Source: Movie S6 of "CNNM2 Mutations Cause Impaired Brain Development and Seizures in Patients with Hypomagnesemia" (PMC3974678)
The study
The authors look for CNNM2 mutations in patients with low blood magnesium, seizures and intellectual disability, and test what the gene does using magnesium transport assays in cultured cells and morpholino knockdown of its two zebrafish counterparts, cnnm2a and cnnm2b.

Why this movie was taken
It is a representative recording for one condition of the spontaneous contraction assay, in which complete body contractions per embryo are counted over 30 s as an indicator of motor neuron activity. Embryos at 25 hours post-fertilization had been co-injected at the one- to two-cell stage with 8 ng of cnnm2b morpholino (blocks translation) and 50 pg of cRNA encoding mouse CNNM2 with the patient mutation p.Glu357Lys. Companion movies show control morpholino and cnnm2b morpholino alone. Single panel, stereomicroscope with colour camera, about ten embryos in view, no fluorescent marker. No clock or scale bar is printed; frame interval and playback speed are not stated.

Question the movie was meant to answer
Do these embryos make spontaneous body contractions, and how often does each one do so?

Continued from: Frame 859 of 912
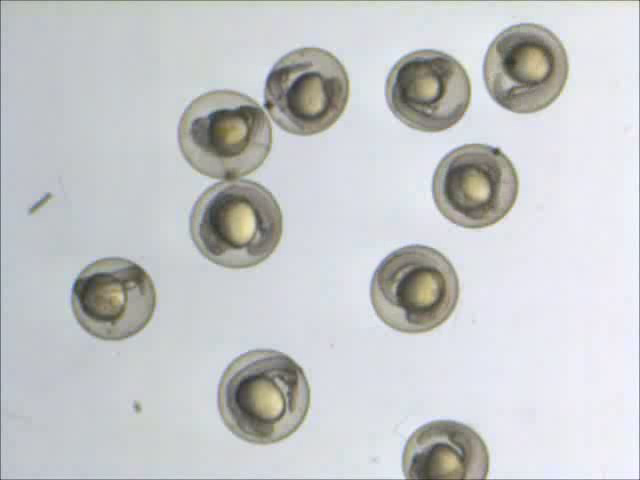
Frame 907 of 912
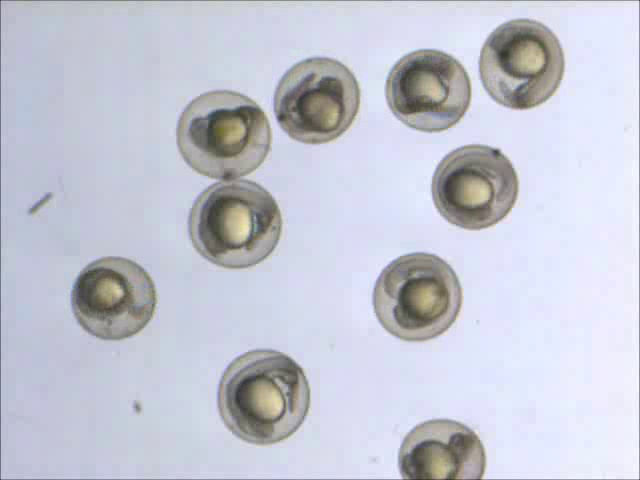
Spinal circuits are still firing as the recording closes. The central embryo coils again within about 8 frames, roughly 45 after its last onset, stays folded until about frame 891, then reopens, so its near-regular pacing lasts to the end. The debris-bearing embryo contracts around frame 875, then swings its tail out and rolls away from its neighbour. The lowermost folds compactly near frame 891, while the embryo below the upper right pair bends early and rests.

The far-left embryo and the upper right pair's left member, both still until frame 899, turn abruptly by frame 907. They are far apart and embryos between them stay still, so this is probably coincidence. The lower-left embryo rests, and the upper left-pair member only shifts its tail slightly early on.

All ten embryos have now contracted, from one clear bend in the upper left-pair member and two full coils in the lower-left to about fifteen in the central one. The rare movers may be delayed or injured at injection, but none lacks a working path from spinal cord to muscle. Motor output clearly persists, but whether p.Glu357Lys restored any CNNM2 function requires the companion counts.

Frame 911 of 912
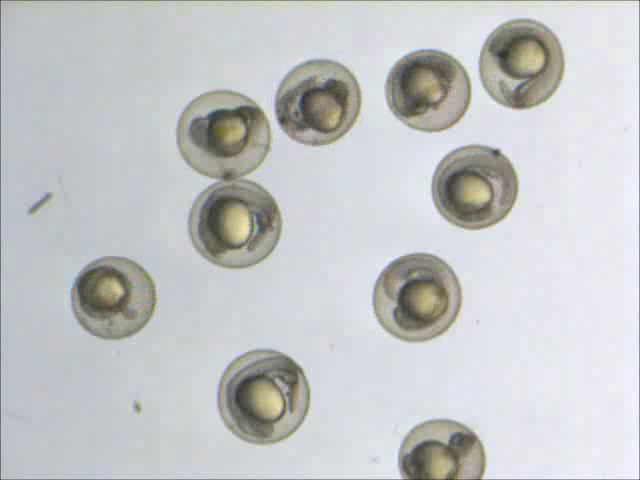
The spinal circuit of the upper right pair's left member drives a fast contraction just as the recording ends. Its tail still lies extended beneath the yolk at frame 909, but by frame 911 the trunk has folded it tightly against the yolk, so the bend takes about 0.1 s or less at the assumed frame rate. That speed fits a burst of motor neuron firing pulling on working trunk muscle. Whether it continues the turn seen by frame 907 or is a second, closely spaced contraction is unclear.

The debris-bearing embryo, extended again after its previous coil, also starts to bend its tail and nudges its chorion. The two chorions do not touch, so the shared timing is probably coincidence. The far-left embryo draws its tail slightly closer to its yolk, perhaps finishing its own turn, and the embryo below the upper right pair just begins to shift its tail.

The other six, including the central and upper left-pair embryos, show no clear movement. Contractions cut off here could be miscounted, a small error for the most active embryos but larger for those that rarely coil.

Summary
In zebrafish at this age, pacemaker-like spinal interneurons excite motor neurons, which drive trunk muscle through acetylcholine; no brain input is needed. Here ten cnnm2b-knockdown embryos carrying mutant mouse CNNM2 RNA coil on their own schedules, within chorions that they push and roll. Seven change posture by frame 39. From about frame 53 to the end the central embryo repeatedly coils, relaxes and rests, with onsets 46–67 frames apart (about 1.5–2.2 s if the recording runs at 30 frames per second). The lowermost embryo repeats a similar cycle about every 78 frames, and from about frame 169 the debris-bearing one makes paired bends at a similar spacing. The right-hand embryos and the lower left-pair member also bend repeatedly. The far-left embryo moves singly near frames 60, 130 and 385, then fires in clusters near 419–531 and 723–751. The lower-left embryo makes two clear full coils, near frames 289 and 710, and two partial bends. The upper left-pair embryo contracts clearly only once, near frames 131–147. Activity persists to frame 911, with no obvious group-wide decline. Contractions are fast; reopening is slower in the central embryo but nearly as quick in the lowermost, so movement alone can overcount coils.

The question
Yes: all ten embryos contract spontaneously (frames 53, 137, 289, 421 and 710 are good evidence). Rates range from one clear contraction in the upper left-pair embryo and two full coils in the lower-left to about twelve in the lowermost and fifteen in the central one. Exact counts are uncertain because bends overlap, viewing angle varies and relaxation resembles movement; rates per 30 s also assume the recording covers that period. The companion recordings move far less by the same motion measure: at most two episodes per embryo with control morpholino (most show none above threshold) and two to seven, mean four, with cnnm2b morpholino alone, against a mean near 18 here, re-extensions included. So this recording gives no sign that p.Glu357Lys brings activity down to the control level. One recording per condition, with no wild-type RNA rescue, cannot settle why activity exceeds knockdown alone; batch, stage or temperature could contribute.

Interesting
1. The central and lowermost embryos keep near-regular but different periods, which suggests that each has its own pacemaker with a fairly fixed recovery time. I am fairly sure of the pacing, unsure of the cause. Motor neuron calcium imaging or patch recording, with magnesium varied and gap junctions blocked, would test it.

2. The debris-bearing embryo usually bends twice about 15–25 frames apart, then rests until the next pair. This could be the double coil, left then right, that appears around 24 hours in other work (PMC8492062), or a coil and its forceful release. Dechorionated embryos filmed from above, with glutamate receptors blocked, would separate these; the choice matters because it doubles or halves the count.

3. The far-left embryo alternates silence with clusters, while the lower-left and upper left-pair embryos rarely fire, so a group mean may hide different firing patterns. The upper left-pair embryo also has a small yolk and compact body and may be delayed or malformed; this is a guess. Longer recordings with intervals analysed per embryo, staging, touch responses and measured knockdown would show whether such embryos belong in the counts.

